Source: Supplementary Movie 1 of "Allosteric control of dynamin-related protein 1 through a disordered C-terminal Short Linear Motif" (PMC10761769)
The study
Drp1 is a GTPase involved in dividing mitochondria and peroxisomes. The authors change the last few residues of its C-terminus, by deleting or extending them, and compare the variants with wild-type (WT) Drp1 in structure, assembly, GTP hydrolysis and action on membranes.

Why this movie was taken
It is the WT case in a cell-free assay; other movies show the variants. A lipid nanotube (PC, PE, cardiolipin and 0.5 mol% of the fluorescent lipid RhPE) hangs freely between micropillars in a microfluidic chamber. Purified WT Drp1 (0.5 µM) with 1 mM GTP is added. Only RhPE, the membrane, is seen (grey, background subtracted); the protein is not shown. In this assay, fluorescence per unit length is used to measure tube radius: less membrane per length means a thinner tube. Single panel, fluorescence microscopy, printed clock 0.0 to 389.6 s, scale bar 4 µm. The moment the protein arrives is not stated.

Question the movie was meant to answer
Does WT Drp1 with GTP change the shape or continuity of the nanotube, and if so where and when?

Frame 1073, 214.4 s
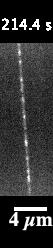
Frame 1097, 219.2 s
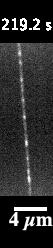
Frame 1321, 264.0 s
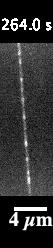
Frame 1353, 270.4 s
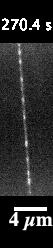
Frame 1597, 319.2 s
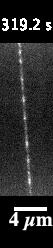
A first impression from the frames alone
WT Drp1 plus GTP is followed by a long-lived constricted state that neither cuts nor relaxes. Seen: after about 200 s the necks hold near 0.45 of their starting RhPE (value from the notes) for some 190 s. The tube stays straight and bridged, and the same row of bulges recurs in every later panel. Established: in another reconstitution, Drp1 with GTP cut membrane tubes or narrowed and released them repeatedly. Companion movies of two C-terminal variants and of WT with GIPC-1 end in sudden loss of the tube. Inference: constriction and cutting may be separable steps, and WT alone may stall between them. The WT tail might act as a brake on the last step, which a partner or a tail change releases. Incomplete coverage, a wide starting radius or spent GTP could also explain the stall.

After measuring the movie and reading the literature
Wild-type Drp1 narrows the tube without cutting it
In this one filmed tube, wild-type Drp1 with GTP squeezes the membrane into a lasting row of necks and bulges that does not break for about three minutes, which is what the source paper itself reports and counts over many tubes.

The observation holds for the one wild-type tube filmed. A uniform lipid tube begins to narrow about 20 s into the movie and settles into bright bulges joined by dim necks. From 200 s to the end the average neck keeps 0.48-0.49 of its starting signal. Followed one by one, 7 of 9 necks stay within 0.08 of themselves. Two do not: one was still deepening, and one at the field edge partly refilled as a bulge slid toward it. 'Held' is therefore true of most necks, not all. No break appears above noise, while the same kind of measurement shows complete loss in 4 of 4 companion movies. No neck shows a constrict-and-release cycle; artificial 20 s releases were recovered in 9 of 9 necks, though 5 s ones would be missed. Bleaching and focus are unlikely, because bulges brighten as necks dim and the total is steady after 120 s.

The interpretation, that wild-type Drp1 stalls between narrowing and cutting and that its tail restrains the last step, is the paper's own. Its text gives a stable 14 ± 2 nm radius. Fig. 4a shows this kymograph, and Fig. 4b counts 93 of 96 wild-type tubes uncut. Supplementary Fig. 8a plots no cutting in 154 wild-type tubes. The tail extension cuts 104 of 123, and GIPC-1 raises cutting to about 34% of 120. The Discussion calls the tail auto-inhibitory.

Several facts limit the brake idea. Relative necks just before cutting were not deeper than the stalled wild-type necks in any of the four companion movies, although optics and unknown starting radii weaken this comparison. Deleting the tail gives only modest cutting: 41 of 115 tubes for one deletion and 10 of 95 for the other. The protein is unseen, and the decisive additions (fresh GTP, or GIPC-1 on a stalled tube) cannot be tested here. I rate the stall near-certain in this assay and the brake as its main cause at about 60%.

Other explanations look weaker. Wild-type tubes that stay whole overlap in starting radius with extension tubes that cut. By my estimate about a tenth of the GTP would be used (inference). Longer waiting stays open, since no watching time is given.

Another group saw Drp1 alone cut tubes and saw wide ones narrow and recover. The disagreement is real, and the paper limits its claim to its own conditions.

Verdict: real, but already reported, plotted and interpreted in the source paper.

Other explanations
1. WT would cut if given longer (about 8%). For: WT+GIPC-1 took 267 s; watching time per tube is not given in the Methods; neck 39 was still deepening. Against: average flat for 190 s; 93 of 96 uncut.
2. Wide starting radius (about 3%). For: ΔCT4/6 cut mainly tubes below about 30 nm; elsewhere very wide tubes resisted Drp1. Against: uncut WT tubes start at about 14-72 nm, median about 34 nm, like the CT+ tubes that cut.
3. Spent GTP (about 5%). For: no GTP regeneration in the Methods. Against: 0.5 µM Drp1 at about 30/min would use about 0.1 of 1 mM in 6.5 min (inference). Fresh GTP was not tested.
4. Tag, added-residue or preparation effect rather than a native brake (about 20%). For: another laboratory's Drp1 cut tubes; added C-terminal residues switch on cutting while deletions do so weakly. Against: GIPC-1 releases cutting with unmodified WT tail.
5. Incomplete coverage (about 5%). Protein is invisible; tests need a protein channel.
6. Bleaching, focus or display (<2%): bulges brighten while necks dim and total is constant.
7. Protein-free necks (<2%): no such movie; tube uniform for the first 15-20 s.

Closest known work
Nearest: PMC10761769 (opened), the source itself: same movie, same result, counted, with the same brake interpretation. Nothing of the finding is left as new.
PMC6286342 (opened): Drp1 with GTP on preformed tubes. Same: tube dimming read as constriction. Differs: tubes up to 200-250 nm radius were cut, and wide uncut tubes constricted and recovered in cycles instead of holding. Its introduction says earlier in vitro studies found that Drp1 at most stabilises constricted tubes without cutting, so the stall was known before.
PMC6051998 (opened): electron microscopy of local tube constriction by WT Drp1 2 min after GTP, and auto-inhibition by a different disordered region. Not live, not the C-terminal tail.
PMC10864337, PMC5587723, PMC12790805: search listings only, not opened.

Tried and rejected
Cuts or gaps after 200 s: none above noise. Neck-by-neck constancy: 7 of 9 constant, one deepening, one edge neck partly refilling. Relaxation cycles: none; injected +0.25, 20 s events recovered in 9 of 9 necks, 5 s events not safely detected. Selection bias: necks chosen before 200 s keep the plateau. Deeper relative necks before cutting: came out against, 0 of 4 companion tubes. Splices: steps at about 49 and 150 s are unexplained but precede the plateau; total changes only from 0.735 to 0.757 across 150 s. Not possible here: radius calibration, protein-free tube, GMP-PCP, fresh GTP or GIPC-1 added to a stalled tube.

